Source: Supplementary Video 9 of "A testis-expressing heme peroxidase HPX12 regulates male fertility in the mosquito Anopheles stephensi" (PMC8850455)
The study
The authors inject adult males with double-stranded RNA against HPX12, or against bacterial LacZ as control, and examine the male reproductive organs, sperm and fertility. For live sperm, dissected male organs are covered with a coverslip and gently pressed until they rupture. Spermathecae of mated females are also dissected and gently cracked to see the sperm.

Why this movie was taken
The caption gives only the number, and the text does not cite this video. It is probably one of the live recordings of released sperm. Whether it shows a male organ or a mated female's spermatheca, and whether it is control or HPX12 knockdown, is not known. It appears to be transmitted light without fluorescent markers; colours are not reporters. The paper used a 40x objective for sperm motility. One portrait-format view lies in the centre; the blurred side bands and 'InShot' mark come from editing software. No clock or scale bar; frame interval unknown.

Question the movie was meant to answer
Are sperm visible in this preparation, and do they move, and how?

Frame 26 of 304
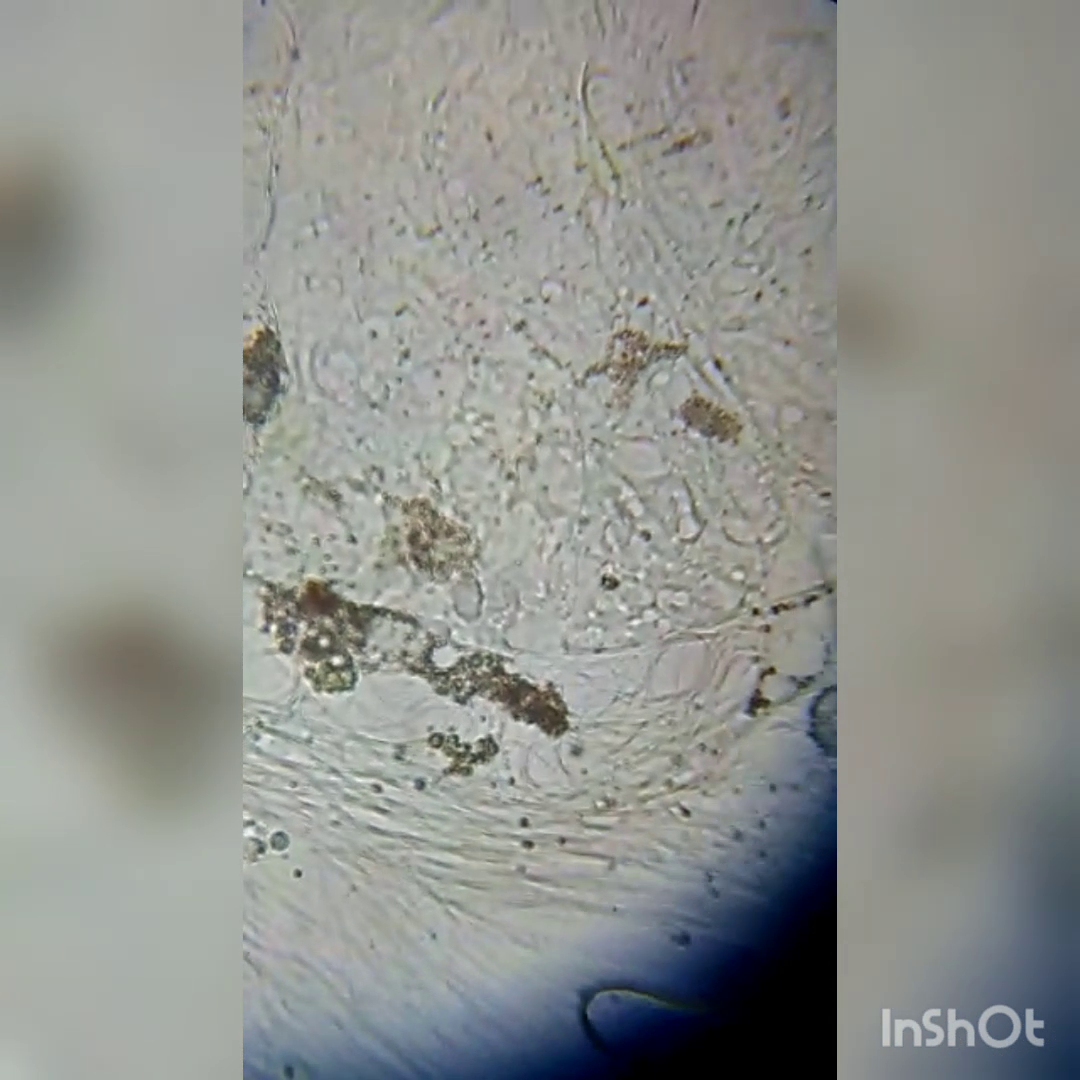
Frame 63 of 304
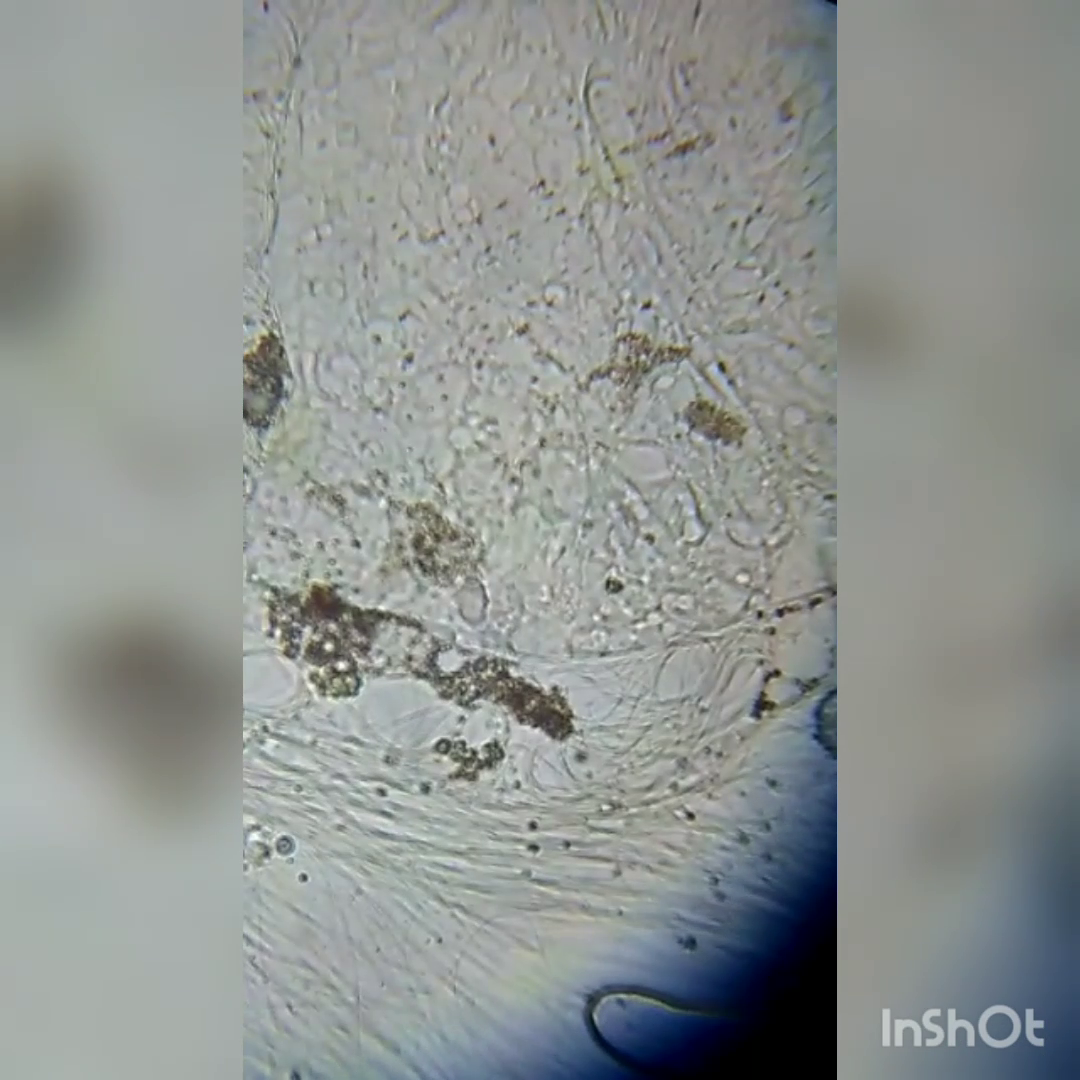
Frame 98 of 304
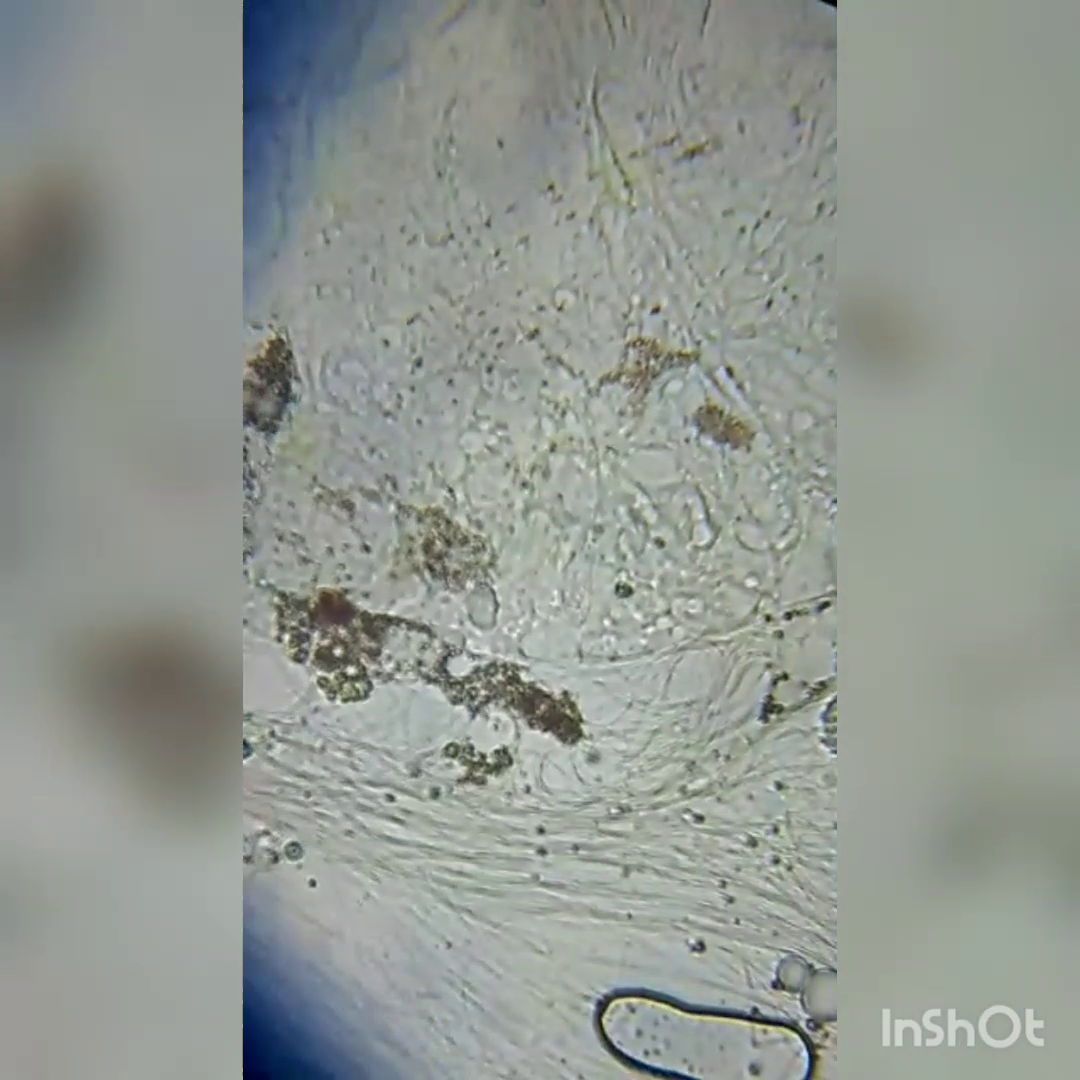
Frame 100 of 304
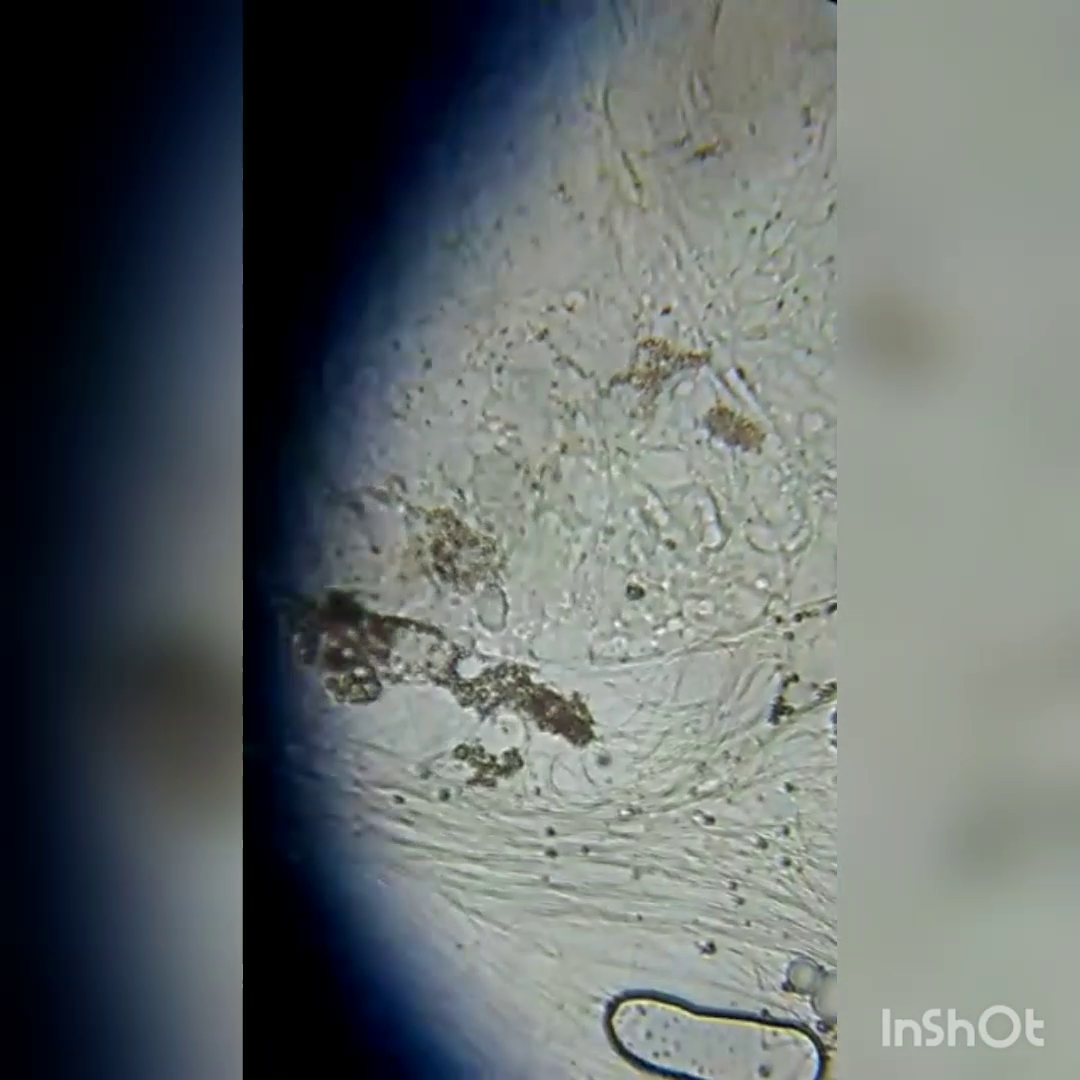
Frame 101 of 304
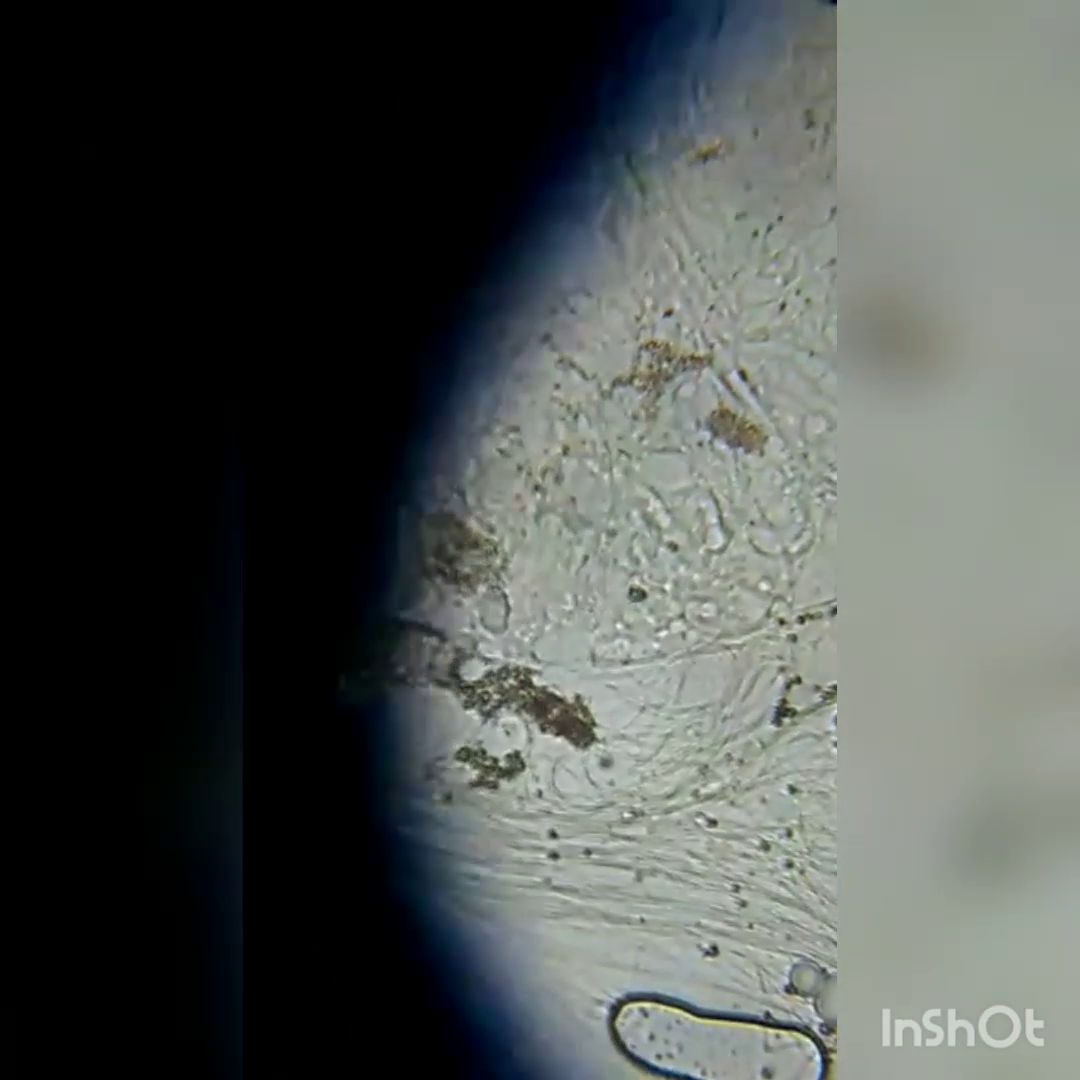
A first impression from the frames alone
Tail bending is confined to one pocket inside a large, still mass of filaments. Frames: arcs in this pocket are redrawn repeatedly to the end of the clip. The parallel bundle, embedded granules and motorless bubble only share a rigid drift. Knowledge: packing, adhesion, lack of activation, immaturity or low ATP can each stop flagella from bending visibly. Inference: free space may be a local permit for beating, so counting motile tails in a crushed organ could measure packing as much as sperm quality. That would matter for any HPX12 comparison based on such clips.

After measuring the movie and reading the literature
Sperm tails bend in one small gap
In one squashed control mosquito male organ, sperm tails sweep back and forth in one of three loosely filled areas examined while the packed bundle beside it looks still, so open space alone does not explain which tails move.

What is not settled comes first. Whether packing keeps the bundle still needs dilution, an activator and a viability dye. None can be done on this clip, and the available internal test went against space as sufficient: of three loosely filled areas, one has sweeping tails and two do not.

The clip shows a ruptured male organ from a control mosquito; it is the field of Fig. 3C c1', labelled motile sperm. After registration, dark curved filaments in the clear space left of the small clump sweep across and back, each sweep lasting about 25-45 frames. Ten frames apart, this space correlates with itself at 0.30-0.68, against 0.94-0.98 in two bundle windows and 0.97-0.98 in the long clump.

Several measurements narrow this. The arcs right of the small clump, the clearest in stills, are as steady as the bundle, 0.94-0.95. Another gap drifts slowly, and over 80 frames changes more than the left space does. With re-alignment, the contrast between left space and bundle shrinks to 0.903 against about 0.945, and the strongest signal comes from free granules, 0.561. The bundle is slightly less stable than the bubble (0.973), so weak beating inside it is not excluded.

I still think some tails bend actively (0.75), because they reverse and change curvature while nearby arcs stay put. That is inferred; flow remains possible. For the still bundle, lack of room (0.3), inactivity (0.4) and hidden beating (0.2) all remain. Insect sperm are often quiescent until activated, which could explain still tails in open fluid.

The pattern was reproduced in none of five other movies opened, of which three could be measured. In Video 1 a bundle window itself moves, 0.881 at lag 10 falling to 0.392 at lag 40, so stillness is not a rule for bundles. In Videos 6 and 8, probably silenced, loose tails are nearly still and only slightly less steady than dense ones. Video 10 could not be registered; Video 5 was not analysed.

The paper reports lower velocity after knockdown from 30 randomly chosen sperm per group; the passages I read do not discuss position or packing. In Aedes, sluggish sperm in a tangled mass are already described. What is left is a modest caution from one control field: apparent motility depends on where one looks. No effect on the HPX12 comparison is shown.

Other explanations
(a) Passive flow or Brownian motion moves the tails. For: granules tumble and the small clump shifts in the pocket. Against: arcs sweep and reverse while arcs to the right stay still. About 0.25. For the still bundle: (b) inactive tails (immature, not activated, low ATP, dead) whatever the space. For: loose arcs right of the clump are as still as the bundle (0.94-0.95); loose tails in Videos 6 and 8 stay 0.926 and 0.970 correlated at lag 10. Against: some tails in the same field probably move. About 0.4. (c) Beating below visibility through small amplitude, defocus or compression. For: bundle slightly less stable than bubble, 0.945 against 0.973. Against: low contrast alone could do this. About 0.2. (d) Adhesion to glass or tissue: untested, about 0.1. (e) Whole-field drift or illumination as the source of the sweeps: rejected, because clump and bundle at neighbouring positions stay stable.

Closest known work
Nearest: PMC6898104 (opened, passages). Aedes aegypti sperm from cracked spermathecae are sluggish early after mating, those leaving the bundle swim weakly, and at 2 h sperm appear moderately motile but unable to escape the mass; the authors suggest a tangle that later loosens. Same: tangling and activity state are confounded in a mosquito sperm mass. What is left here: a within-field measurement in one Anopheles male-organ squash, where one loose area has sweeping tails and two do not. PMC9934393 (opened, passages): sperm are usually quiescent until activated, and Culex motility depends on kinase and phosphatase activity; precedent for rival (b), no packing. PMC11257277 (abstract opening only): algal sperm packets, remote. Seven completed searches (an eighth was refused) found no Anopheles map of beating against density; this is not proof of absence.

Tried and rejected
Temporal SD and SD/gradient maps: inflated by high-contrast clumps and the dark rim, so replaced by patch correlation. Drift or compression as sole cause: rejected by stable neighbours. Video 10: registration failed (median 1-corr 0.28 at lag 5, with residual pan), so no claim. First batch over other movies returned no output. Packing as a general rule: not supported. In Video 1 a bundle window itself loses correlation (0.881 at lag 10, 0.736 at lag 20, 0.392 at lag 40) though testis stays at 0.984 at lag 10, so a bundle is not always still. In Videos 6 and 8 loose areas are slightly less stable than dense ones (0.926 against 0.978; 0.970 against 0.991), the expected direction, but small and with unmatched contrast. No treatment comparison was tried: cameras, magnification and frame intervals differ or are unknown, and windows were chosen for being quiet.

